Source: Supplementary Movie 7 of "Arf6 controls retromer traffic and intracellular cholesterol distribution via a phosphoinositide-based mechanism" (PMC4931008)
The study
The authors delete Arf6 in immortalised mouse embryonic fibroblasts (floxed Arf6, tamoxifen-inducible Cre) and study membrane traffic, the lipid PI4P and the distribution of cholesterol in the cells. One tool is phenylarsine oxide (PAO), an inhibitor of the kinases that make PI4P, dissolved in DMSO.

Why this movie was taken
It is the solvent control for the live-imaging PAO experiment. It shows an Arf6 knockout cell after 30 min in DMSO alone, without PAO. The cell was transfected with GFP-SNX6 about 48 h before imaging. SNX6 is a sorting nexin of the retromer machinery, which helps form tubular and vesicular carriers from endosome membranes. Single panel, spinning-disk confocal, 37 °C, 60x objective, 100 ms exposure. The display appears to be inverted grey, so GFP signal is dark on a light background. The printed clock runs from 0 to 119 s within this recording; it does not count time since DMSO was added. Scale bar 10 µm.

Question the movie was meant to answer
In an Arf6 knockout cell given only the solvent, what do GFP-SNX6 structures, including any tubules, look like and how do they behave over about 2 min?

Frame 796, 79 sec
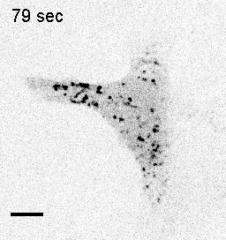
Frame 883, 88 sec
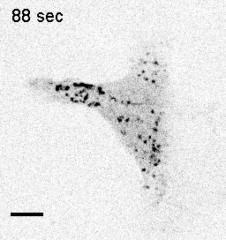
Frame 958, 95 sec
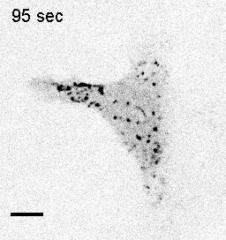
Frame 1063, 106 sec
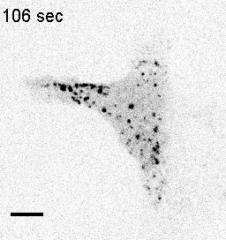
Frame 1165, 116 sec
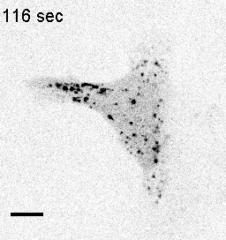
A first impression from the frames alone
The endosome that tethered the carrier appears to be the one that later becomes the large central endosome, while the parent endosome dims. Seen: the spot holding the thread's trailing end at about 82-93 s stays nearly in place at 95 and 99 s, then is clearly larger and stronger at 102-106 s and elongates by 109-112 s. Over about 92-102 s the parent endosome weakens to a small spot at roughly its old position. The notes treat the stalled partner and the enlarged central endosome as separate stories. Inference: the long contact could have transferred membrane or SNX6, or the partner could have matured or fused with unseen vesicles before making its own projections. Opposite changes in two neighbours are less easily explained by uniform focus drift, but a tilted plane or vertical movement could still do it.

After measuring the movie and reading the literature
Endosome brightens after letting go of a tubule
In one cell, one small endosome sat at the rear end of a stalled membrane tubule for about 16 seconds, dimmed when the tubule left, and then grew to about twice its earlier brightness, with no sign that the tubule's presumed parent supplied the extra material.

What could not be tested comes first: there is one event, one optical plane and one marker, so no cause of the brightening can be established.

A GFP-SNX6 tubule slides from an endosome near the process and its rear edge stalls for about 16 s at a small endosome in the cell body. The first reader proposed that this holder later becomes the large central endosome while the parent dims, and that material may have passed between them.

The identity holds: one uninterrupted trace, nothing large arriving. The brightening is real in projection. From just after release it is about threefold by a fit that tolerates clipped pixels. That baseline is a dip, however. On the side free of the thread, signal is about 1130-1200 during contact, 606 after release and 1848 when large, so the gain over contact level is 1.5-1.6-fold with clipping, or roughly two- to threefold when fitted.

The proposed transfer is not supported. Thread-free signal drifts down before release and climbs only afterwards. The parent's main loss is earlier, at about frames 857-881, as it becomes Y-shaped, stretches and splits. Its remnant does fade while the holder grows, but by about 780 units against about 4000. One measurement cuts the other way: a bead docks on the holder at 841-859 and raises its signal, though a bead then leaves and the signal returns to its earlier level. A delayed effect of that encounter is untested.

Rises of this size occur in 7 of 91 isolated tracks in this cell, the holder ranking ninth of all 147. Within the same interval only 2 of 31 spots doubled, one being the holder, and the median was 1.08. So whole-field drift is out, and the rise is uncommon at a given moment but not unique. SNX6 recruitment or unseen fusion and vertical movement remain equally likely; widening disfavours refocusing of a point but not a large sphere rising into the plane. Other files show fewer rises by absolute gain, but their display scale differs.

The paper's Fig. 3g shows this very thread up to just after release, without mentioning DMSO. Label styles suggest Movies 6 and 7 may be swapped (inference). Pages 4-9 of the supplement show no live SNX6.

SNX6 endosomes are known to fuse and divide, and kiss-and-run contacts on sorting endosomes are published. What is left is the order of events in a single well-tracked case, with no demonstrated link between contact and growth.

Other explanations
Real SNX6 recruitment, maturation or fusion with out-of-plane vesicles: about 43%. For: smooth joint rise of amplitude and width, later elongation. Against: no docking seen at 1005-1087. Untested: needs z-stacks.
Vertical movement of this endosome alone: about 43%. For: sectioned single plane, neighbours vary 0.49-1.32 independently. Against: width grows with amplitude, unlike refocusing of a point; a large sphere could still do this. Untested.
Transfer through contact, including the docking bead or a delayed effect of what it or the thread delivered: about 8%. For: bead episode at 841-859, thread really stalls. Against: signal returns to baseline, then falls before release.
Whole-field focus drift, tilt or display change: about 4%. Against: flat backgrounds, median 1.08, neighbours moving both ways.
Other endosome arriving: about 2%; continuous trace. Brief crossings at 797-805 leave the trace intact.

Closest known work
Nearest: PMC2714578 (opened): live GFP-SNX6, and states that retromer-decorated vesicles and tubules undergo fission and fusion events. Left as new: only the order of one event (tubule stalls at a second endosome, leaves, that endosome then brightens), with no cause shown.
PMC4931008 (opened): same cell and thread (Fig. 3g), stops before the growth.
PMC9359993 (opened): kiss-and-run of Rab5/Rab11 vesicles on SNX1 sorting endosomes, cargo flow needing SNX6. Same: transient contacts. Different: cargo flow measured there, not here; mostly C. elegans.
PMC3091875 (opened): tubule fission triggers maturation of the residual endosome. Different: acidification and movement, not SNX6 gain, and here the holder is not shown to be the tubule's source.
PMC2966440, PMC8635980: seen in search only, not opened.

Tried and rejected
Arrival of another endosome. Whole-field drift or display change. Uniqueness of the growth. My first statement that the holder did not gain during contact: narrowed, because of the bead episode. My first gain of about threefold: it holds from the post-release dip; against contact level it is x1.5-1.6 clipped or x2.1-3.1 fitted. Box estimate of the thread's own signal (about 2600) dropped as evidence because the box includes other structures. c1 values before about frame 811 dropped, because that back-track jumped onto the holder. First base-rate script crashed.

